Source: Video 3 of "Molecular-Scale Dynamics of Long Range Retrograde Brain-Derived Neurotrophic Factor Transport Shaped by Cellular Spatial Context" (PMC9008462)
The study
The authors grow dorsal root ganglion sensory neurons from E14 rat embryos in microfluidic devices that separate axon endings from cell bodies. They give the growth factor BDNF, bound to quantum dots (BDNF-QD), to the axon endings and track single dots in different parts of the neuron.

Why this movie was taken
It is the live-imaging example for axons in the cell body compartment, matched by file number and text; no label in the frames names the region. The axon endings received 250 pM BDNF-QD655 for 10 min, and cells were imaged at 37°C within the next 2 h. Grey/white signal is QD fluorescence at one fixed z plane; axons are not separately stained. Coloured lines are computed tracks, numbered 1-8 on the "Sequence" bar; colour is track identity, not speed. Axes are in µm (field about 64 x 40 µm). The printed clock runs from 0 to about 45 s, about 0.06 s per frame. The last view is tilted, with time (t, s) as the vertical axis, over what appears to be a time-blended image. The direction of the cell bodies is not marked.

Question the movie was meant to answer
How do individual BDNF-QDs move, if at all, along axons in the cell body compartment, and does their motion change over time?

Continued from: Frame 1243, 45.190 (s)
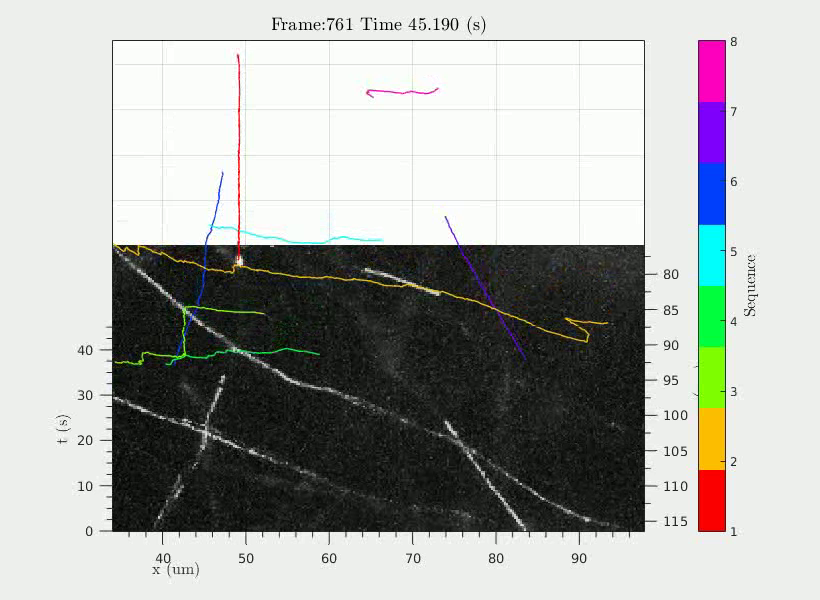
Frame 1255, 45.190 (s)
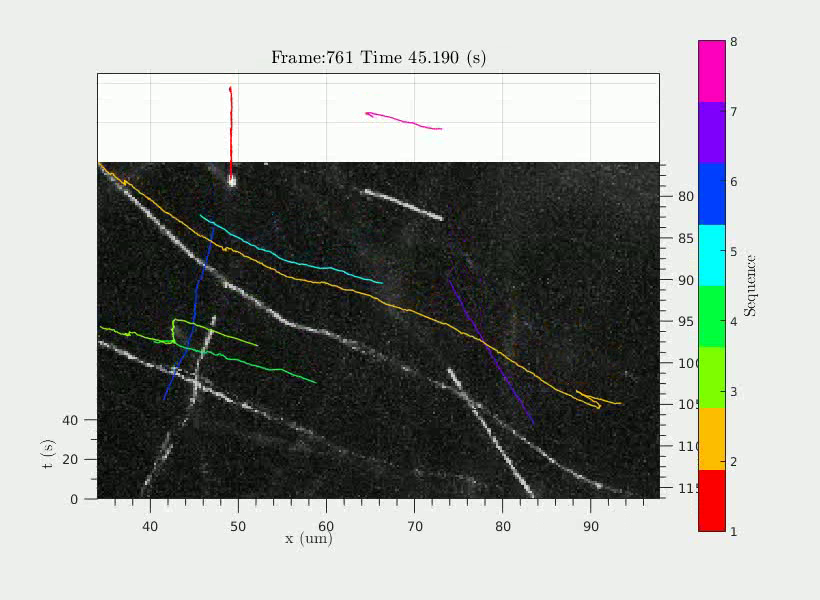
No further transport is recorded: the clock stays at 45.190 s while the plot keeps tilting toward the image plane. Where the third and fourth BDNF-QD cargoes met, the time-blended signal looks briefly doubled, as two near-parallel lines less than 1 µm apart. With the labels exchanged, the brighter cargo kept to one line and the dimmer to the other both before and after the meeting. A cargo could therefore have passed its held neighbour on a slightly offset course, using another microtubule in the same axon or a touching axon. Localisation error is a weaker explanation, since each cargo stayed on its own side.

The sixth, seventh and eighth streaks stop abruptly at their leading ends, but those tracks all reach about 45 s, so the recording ended rather than the transport. Behind the sixth track's start, patchy signal runs several µm further along the same line, where the sixth had entered before tracking began and a later dot followed it. Its axon therefore extends beyond the tracked path and carried at least two cargoes. The first dot remains fixed.

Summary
Sensory neurons carry growth-factor signals from distant axon endings to the cell body. In other work, internalised BDNF and its receptors travel in endosomes, mainly pulled by dynein along microtubules. The BDNF-QD cargoes here behave consistently with this, although membranes, receptors and motors are unseen. The first dot only jiggles, within about 1 µm, from 0 to 45 s. The second hesitates over its first 15 µm along x, stopping at about 1.3–2.2, 3.3–5.3 and 16.6–18.5 s. It then runs about 42 µm farther along x in 20 s, often above 2 µm/s, holds near 91 µm at 39.3–41.5 s, steps back 2–3 µm in about a second and advances. The third and fourth tracks meet at about 15.2 s, where one cargo stays held until about 25 s while the other passes. The fifth follows the second's route 7–10 s later. After about 25 s, the sixth, then the seventh and eighth, move along other paths. Fainter, untracked dots use several of the same routes. Neighbouring cargoes pause independently, so transport seems to be controlled locally, probably by motors, tethers and tracks.

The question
The movie answers partly. Seven of the eight tracked dots move persistently along narrow, near-straight routes, typically at 1–3 µm/s, with slowdowns, stops lasting from about 1 to 11 s, and a few short reversals; one dot never travels. Speed changes within individual cargoes, most clearly in the second, but eight tracks over 45 s show no common trend. The 37.817 s frame shows the long, shared routes; the position–time view at 45.190 s shows runs, holds and reversals best. Retrograde direction remains unproven because the cell body side is unmarked. Some track ends are lost detection, since faint spots move on beyond them, and at least one pair of labels was probably swapped.

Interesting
1. One cargo overtook a stalled neighbour. At about 15.2 s the third and fourth tracks exchange slopes and brightness, the overtaken cargo keeps glowing dimly in place, and the two courses lie less than 1 µm apart. The hold may therefore belong to that cargo's motors or tether rather than a blocked axon. Confidence is fairly high for the overtaking, low for its cause; two-colour BDNF-QDs with labelled microtubules and axon membrane would test it.

2. The second and fifth cargoes both slow just before 49 µm on x and quicken there, about 8 s apart, yet slow at different places later. A local microtubule feature may delay entry to the next stretch. Confidence is low with two cargoes; many runs mapped against microtubule ends, modifications and MAPs would test it.

3. The second cargo's reversal at nearly 3 µm/s lasts about a second, much longer than elastic recoil in DRG axons (about 0.15 s, PMC4674899), and the seventh cargo heads nearly opposite to the second. Both could involve kinesin-driven transport, or the seventh's axon may simply loop. The motions are clear, but their meaning is uncertain. Tracing axons to their cell bodies, imaging EB3 comets for microtubule polarity and acutely inhibiting dynein or kinesins would distinguish these.

